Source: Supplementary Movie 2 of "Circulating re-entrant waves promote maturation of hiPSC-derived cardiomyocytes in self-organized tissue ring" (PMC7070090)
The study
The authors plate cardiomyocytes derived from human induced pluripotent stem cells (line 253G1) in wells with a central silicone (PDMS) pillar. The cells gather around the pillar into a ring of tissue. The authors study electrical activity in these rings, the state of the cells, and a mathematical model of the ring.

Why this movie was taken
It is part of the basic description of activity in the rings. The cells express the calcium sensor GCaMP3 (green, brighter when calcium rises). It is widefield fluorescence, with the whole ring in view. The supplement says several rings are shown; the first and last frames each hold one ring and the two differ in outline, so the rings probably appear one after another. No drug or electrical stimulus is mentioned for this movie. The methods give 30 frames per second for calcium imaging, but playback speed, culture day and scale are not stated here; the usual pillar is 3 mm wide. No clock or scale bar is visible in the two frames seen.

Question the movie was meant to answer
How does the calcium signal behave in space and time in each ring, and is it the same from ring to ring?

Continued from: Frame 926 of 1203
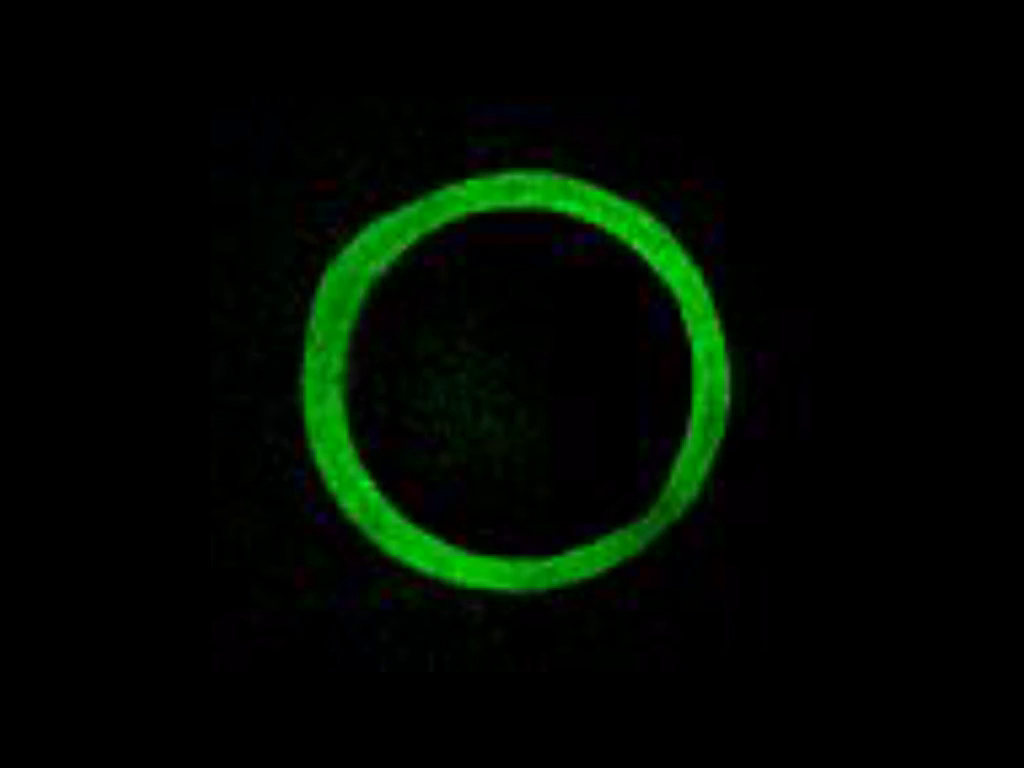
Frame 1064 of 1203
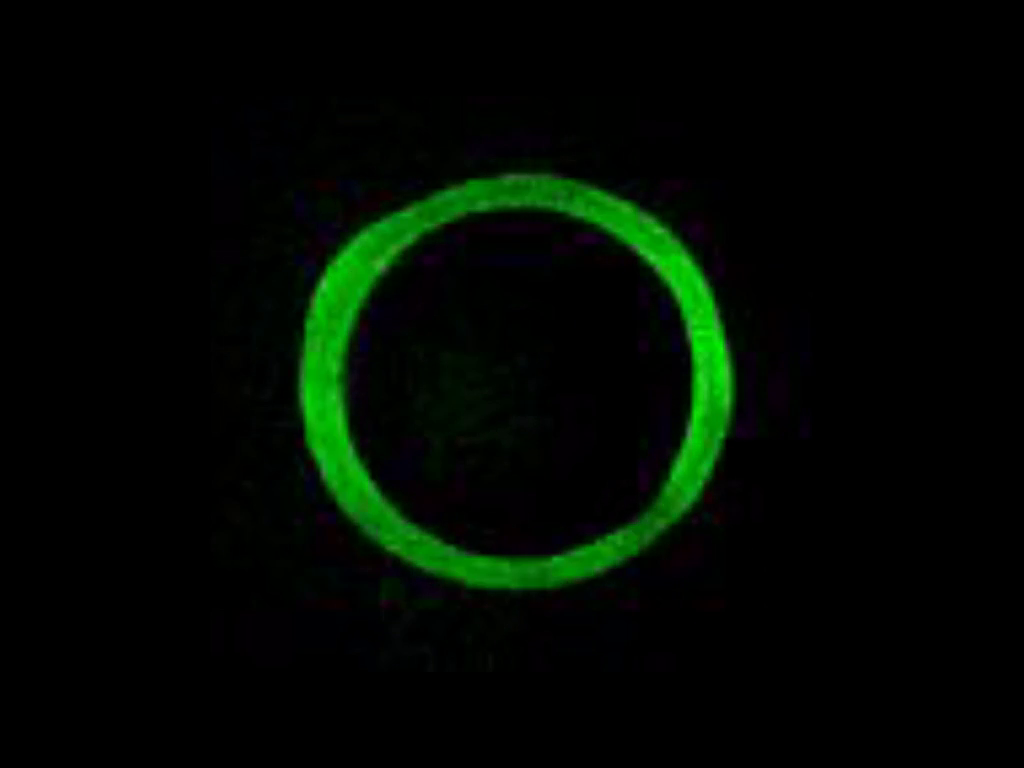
This ring's cells never rest together: two waves of calcium chase each other around it. Two roughly opposite GCaMP3-bright arcs travel the same way round, counterclockwise as displayed and so opposite to the single wave of the previous ring, and the dim stretches travel with them. The wide stretch that was dim first brightens, and the narrow one does too each time a wave passes, so fixed thickness or sensor expression cannot explain the pattern I left open earlier. A brief overall brightening near frame 1015 also lights the cell-free centre, so it is stray light and not a beat.

A pacemaker's two fronts would run in opposite directions and leave quiet behind. This is re-entry, with each wave running into tissue just recovered from the other. Each arc is excited about every 8.3 frames, so one full turn takes about 16.7 frames. The front edge of each bright arc is steep and its tail shallow, which agrees with this direction, and a slowed companion clip of what looks like the same ring shows it directly. GCaMP3 falls only partway between passes, as expected if excitation returns before SERCA and the exchanger finish clearing calcium.

At 25 frames per second, each cell fires about three times a second. Each wave is slower round the ring than the lone wave was, which fits other work in which two waves run slower than one because cells have less time between activations (PMC7031392).

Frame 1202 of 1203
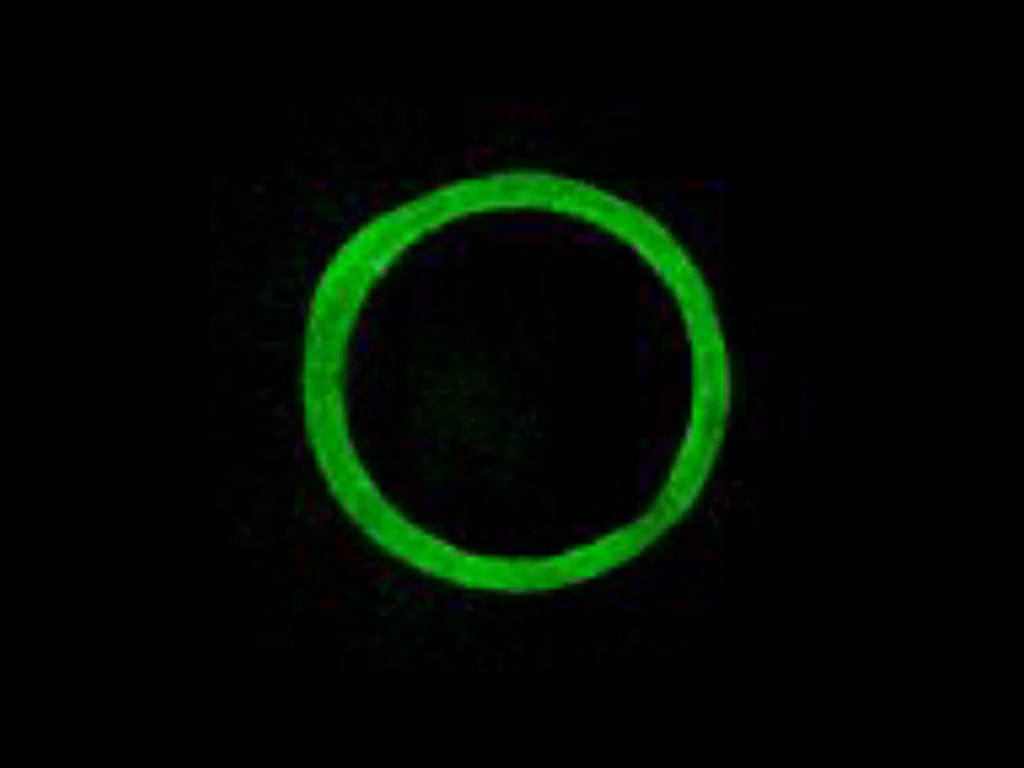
This ring's two waves keep circulating to the end of the record, with no sign of slowing, merging or dying. At every moment two roughly opposite arcs are high in GCaMP3 while the stretches between are lower, and each stretch brightens in turn about every 8.3 frames. Recovering tissue separates the waves and gap junctions pass excitation on, always counterclockwise as displayed.

The rotation is steady. The waves stay in step with a single rate from the ring's first appearance, so about sixteen full turns pass with no jump or reversal, and the two waves stay roughly half a turn apart. Regular spacing is what stable double re-entry needs: if one wave crowded the other it would enter less recovered tissue, slow down and fall back, which would tend to restore the gap.

The contrast between bright and dim arcs is as strong near the end as before, so calcium cycling is not visibly running down over this short record. A second general brightening near frame 1141 again lights the empty centre and does not disturb the waves. No arc-wide rest follows, so termination is not shown.

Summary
In these rings of human iPSC-derived cardiomyocytes, gap junctions probably pass excitation between neighbours. Each excited cell raises its calcium, which GCaMP3 reports, and then clears it, presumably through SERCA and sodium-calcium exchange. Three rings appear in turn, each after a title giving the authors' count of re-entrant waves: 0, 1 and 2.

The first ring (frames 91–439) rested as a whole and fired three shared beats, peaking near frames 121, 253 and 385, 132–133 frames between upstrokes. Each beat began in the same arc and both adjoining flanks, reached the opposite arc about 2.5 frames later, and cleared within roughly 20–25 frames. This fits a slow pacemaker whose two fronts meet and die. The second ring (about 526–832) carried one wave, circling clockwise as displayed every 11.7 frames. The third ring (about 925 to the end) carried two waves, circling counterclockwise, each taking 16.7 frames per turn, so every arc fired each 8.3 frames.

If the clip plays in real time at 25 frames per second, as a companion clip suggests, cells fired about 0.2, 2.1 and 3.0 times per second in the three rings.

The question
The movie answers this well: calcium behaviour differs between rings. In the first, the whole circumference rests together (frames 112, 244, 436) and rises almost together. In the second and third, some arcs are high while others are low at every moment, all arcs take their turn, and the pattern moves one way only, so fixed sensor expression or a pacemaker cannot explain it. Rotation was steady, with no start, stop or reversal in view. The movie shows one ring of each kind, so it does not say how common each is, nor how re-entry began.

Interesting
1. With two waves each cell fires twice per turn, but each wave turns more slowly (16.7 against 11.7 frames), so the firing rate rises only about 1.4-fold and not two-fold. Slowing with more waves is reported for these rings and their model (PMC7031392). Here two different rings are compared, so tissue differences could contribute. Extinguishing one wave in a two-wave ring with a timed stimulus, and measuring the other before and after, would test this.

2. In the first ring each front covers half the circumference in about 2.5 frames, against about 5.9 for half a turn in the one-wave ring and 8.3 in the two-wave ring. Long rest probably lets sodium channels recover and brings cells nearer threshold, so conduction is faster. I am moderately sure, because the fast spread was barely resolved and two cells groups close to threshold could fire with little conduction. Voltage mapping at higher speed, with pacing at several intervals, would separate these.

3. The third ring has a marked narrow stretch. A thin-to-thick change can block conduction one way in models of infarcted heart (PMC4533242), which could start re-entry. This is a guess: initiation was not seen, the one-wave ring has no such sharp narrowing, and in a ring model random starting states alone gave different wave numbers (PMC7031392). Rings moulded with and without a narrowing could be compared, with re-entry incidence scored.

